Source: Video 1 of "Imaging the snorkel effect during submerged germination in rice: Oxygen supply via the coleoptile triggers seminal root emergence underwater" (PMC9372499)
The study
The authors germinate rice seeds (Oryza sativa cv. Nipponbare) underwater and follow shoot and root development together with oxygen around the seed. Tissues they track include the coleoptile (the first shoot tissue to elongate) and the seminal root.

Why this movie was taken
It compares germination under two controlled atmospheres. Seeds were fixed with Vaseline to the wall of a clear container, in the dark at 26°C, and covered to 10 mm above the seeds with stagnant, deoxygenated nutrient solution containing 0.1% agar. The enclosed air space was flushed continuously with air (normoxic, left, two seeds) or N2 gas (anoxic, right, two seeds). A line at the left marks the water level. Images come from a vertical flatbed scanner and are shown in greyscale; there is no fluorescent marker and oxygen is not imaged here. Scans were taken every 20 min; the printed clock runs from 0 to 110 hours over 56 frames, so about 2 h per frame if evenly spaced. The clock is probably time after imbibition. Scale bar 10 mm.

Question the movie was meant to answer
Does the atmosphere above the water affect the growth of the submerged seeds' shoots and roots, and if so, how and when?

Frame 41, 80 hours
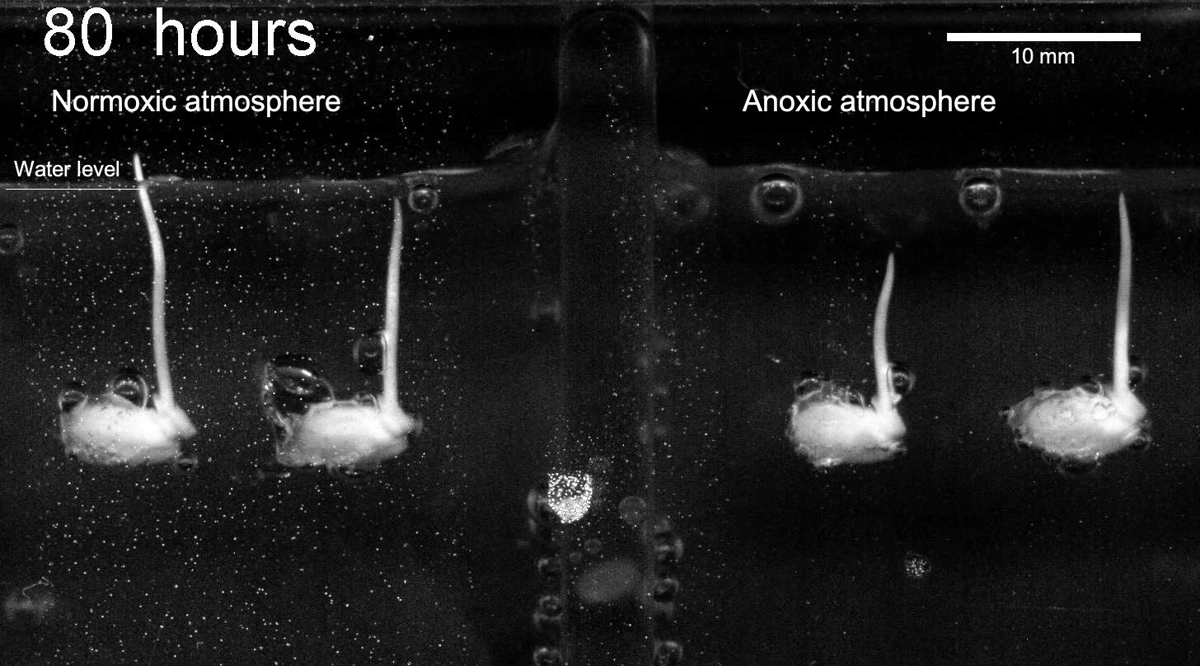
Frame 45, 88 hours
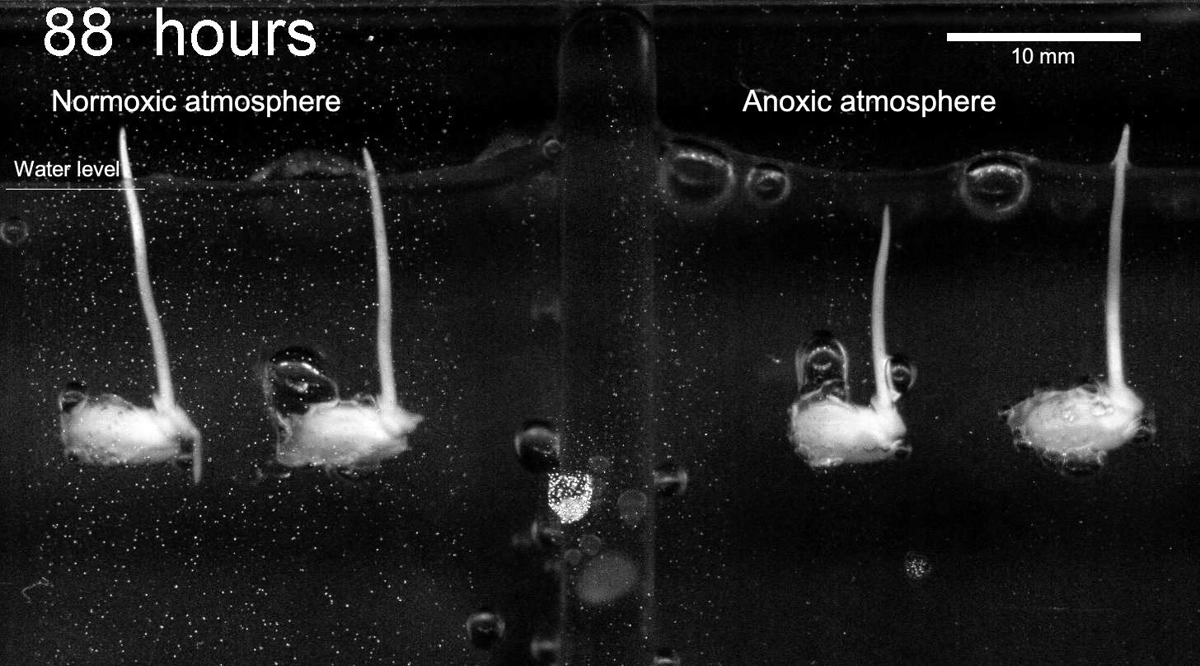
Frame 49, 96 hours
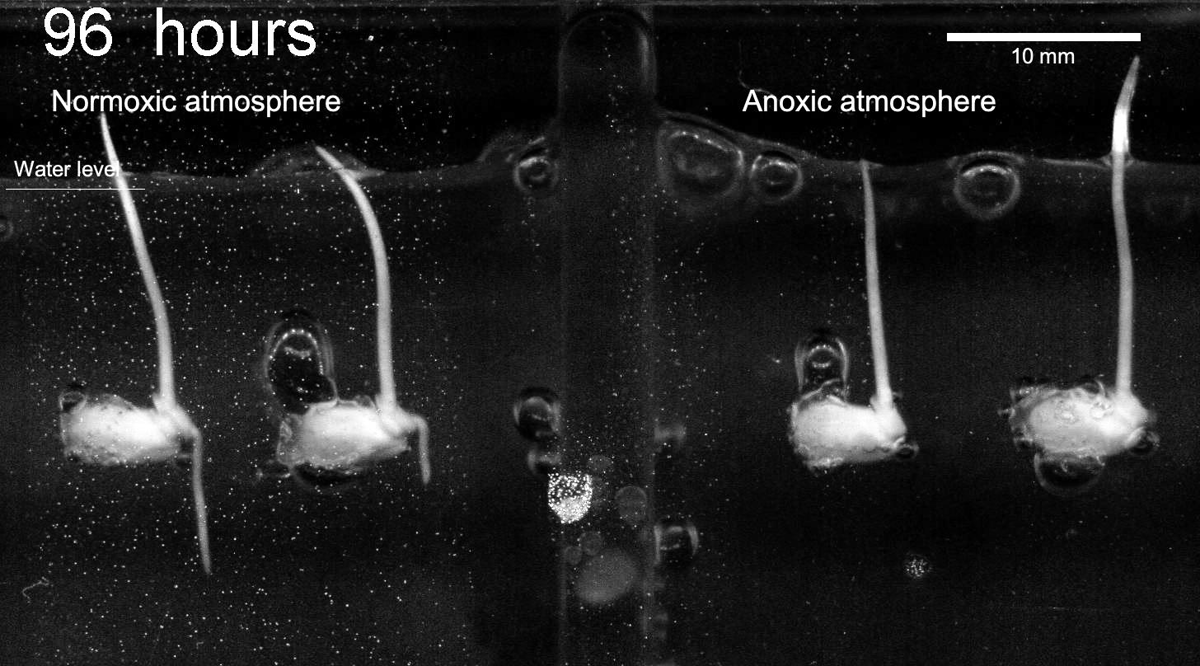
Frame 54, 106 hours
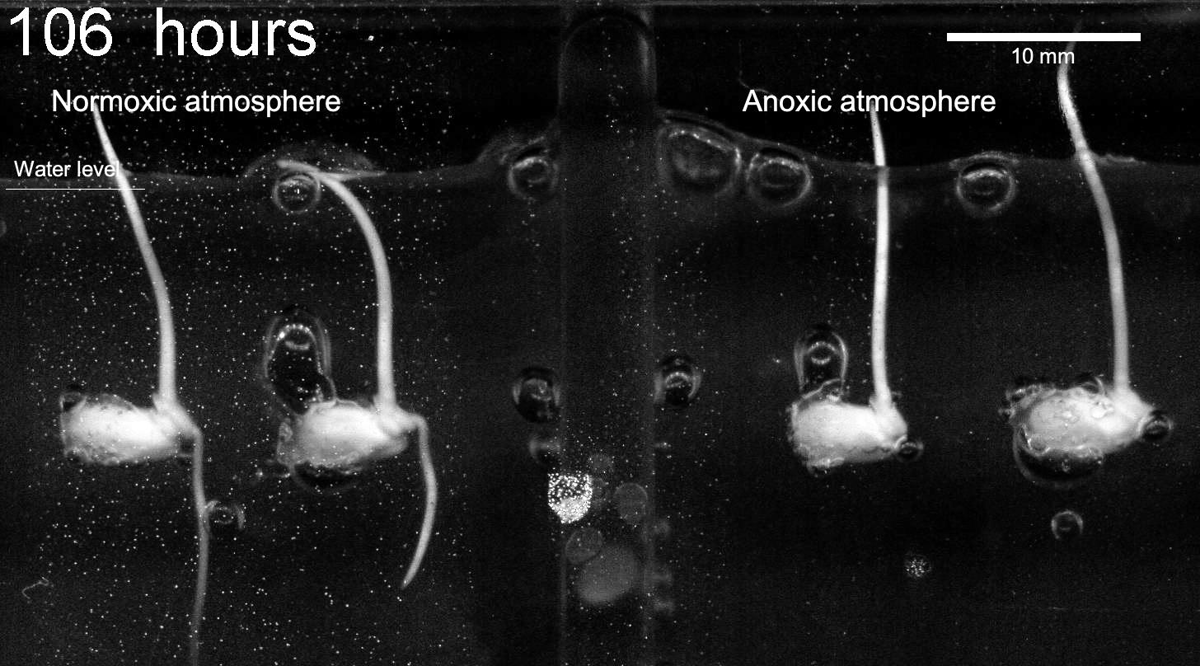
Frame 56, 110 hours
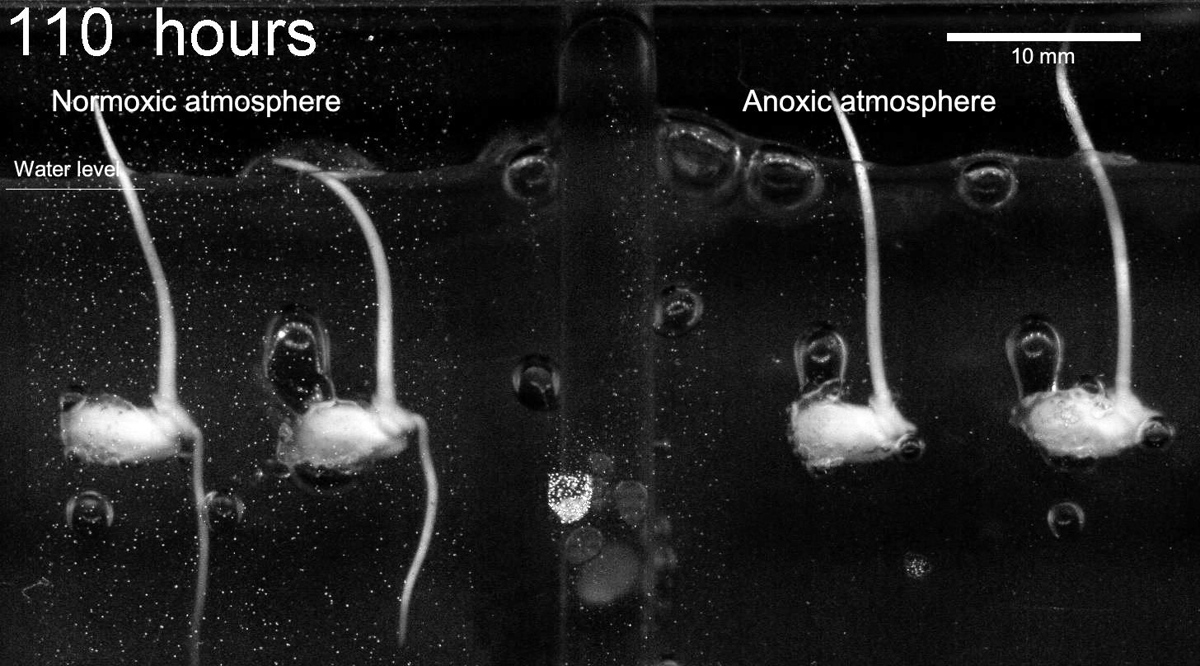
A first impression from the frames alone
Prompt root growth needs oxygen in the gas, not just shoot emergence. Seen in frames: both normoxic embryos show an elongating root within roughly 8 h of their coleoptile meeting air. The taller N2 seedling stands in gas for over 20 h with no elongated root. Established knowledge: rice roots need far more oxygen than coleoptiles do, and gas spaces carry oxygen quickly. Inference: the coleoptile works as a snorkel and lets a waiting root primordium start. This is the movie's main result, but it rests on two seeds per chamber.

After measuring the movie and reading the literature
Air-fed shoot lets submerged rice root emerge
Rice seeds sprouting underwater pushed out a root 4-10 hours after the shoot tip reached air, but not within a day of reaching nitrogen gas, which is the main result the source paper itself reports.

Some tests the claim needs cannot be run here: no tip was sealed, no oxygen was measured inside the tissue or reported for the N2 gas, and oxygen was not imaged under N2. What follows is timing, plus the paper's oxygen images under air.

A rice seed underwater sends up a hollow shoot sheath, the coleoptile, before its root. Under air, 2 of 2 seeds in this movie made a long root. The first touched the surface at 74-76 h and its root was visible at 82-84 h; the second at about 82 h, with a bump at 86-88 h and a root at 90-92 h. Root timing thus follows each seed's own contact. Under N2, 0 of 2 made a long root, after 26-28 h and 14-16 h in gas. Drift and repeated frames do not explain this.

Video 2 adds one more N2 seed with 26-28 h in gas and no long root, making 3 of 3 with more than 12 h; a fourth had only 8-12 h and tests little. When N2 was changed to air at 93 h, 2 of 2 seeds rooted within 7-11 h. Only one is decisive: it had been out since 84-86 h and rooted between 102 and 104 h. The other cleared the surface at about 90-92 h, so its root at 100 h also fits plain emergence. In Video 3 oxygen appeared at 3 of 3 embryos after emergence, at different times, while the water around them stayed low.

So for these seeds oxygen in the gas, and not emergence alone, is what prompt root emergence follows. Passage down the sheath is the likely route but is inferred.

Measurements against an absolute need: the paper's mean N2 root length rises to about 1 mm and about 0.4 mm by 110 h, although its text says no root emerged; 2 of 4 N2 embryos show a late bump of about 0.5 mm, and bubbles obscure parts of others. Embryo ADH falls significantly only relative to the tip-underwater stage. The optode seeds took about 13 h from contact to root, longer than here. A long delay, a trace of oxygen, or coleorhiza swelling would all fit the late bumps.

The finding is the source paper's own headline (PMC9372499; text, Figs 1-7 and both other videos opened). Two opened reviews already give the snorkel idea and root failure without oxygen. Nothing in it is left as new.

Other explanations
1. Age or emergence alone, about 2%. For: switched seed 3 in Video 2 fits it. Against: 3 of 3 long-exposed N2 seeds, and switched seed 4.
2. Oxygen diffusing through the 10 mm of agar solution as main cause, about 4%. For: a shallow gradient exists under air. Against: embryo region stays low until the halo; paper gives below 8% air saturation before contact; roots of the two air seeds follow contact.
3. Chamber or handling, about 2%. Against: Video 2 shows the change inside one chamber, though the switch also disturbed the bubbles and surface by 92 h.
4. Roots hidden by bubbles, about 1% for a long root; bumps up to about 0.5 mm cannot be excluded and 2 of 4 are seen.
5. N2 altering something other than oxygen, about 1%; air flushing also sweeps out CO2 and ethylene (inference, not tested).

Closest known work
PMC9372499 (opened, source): same movie, same observation, same explanation, plus more seeds, the gas switch and oxygen imaging. Nothing is left as new in the finding itself.
PMC7465159 (passages opened, review): coleoptile as snorkel, delayed radicle under low oxygen, root growth after reoxygenation; no timed imaging.
PMC3719019 (passages opened, review): rice extends coleoptiles but fails to form roots and leaves without oxygen.
Kordan 1974 and Narsai 2017 are known only as cited in the source; not opened.

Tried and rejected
Automatic tip tracks merge with printed labels above the surface, so emergence was read from zoomed frames. Seed 1's lowest-pixel track breaks after 96 h. The protrusion-area measure registers the known Video 2 roots from 98-100 h (seed 3) and 104 h (seed 4), but misbehaves where bubbles or a leaving root cross the box, so it was not used for Video 1 air seeds. Drift and duplicate frames were checked and not found. Corrected from my first version: the delay of '6-8 h' was too narrow, and counting both switched seeds as proof that emergence alone is not enough was too strong; only 1 of 2 is. The shorter delay than in the optode experiment was dropped as a finding: different containers, two seeds, perhaps a different criterion.

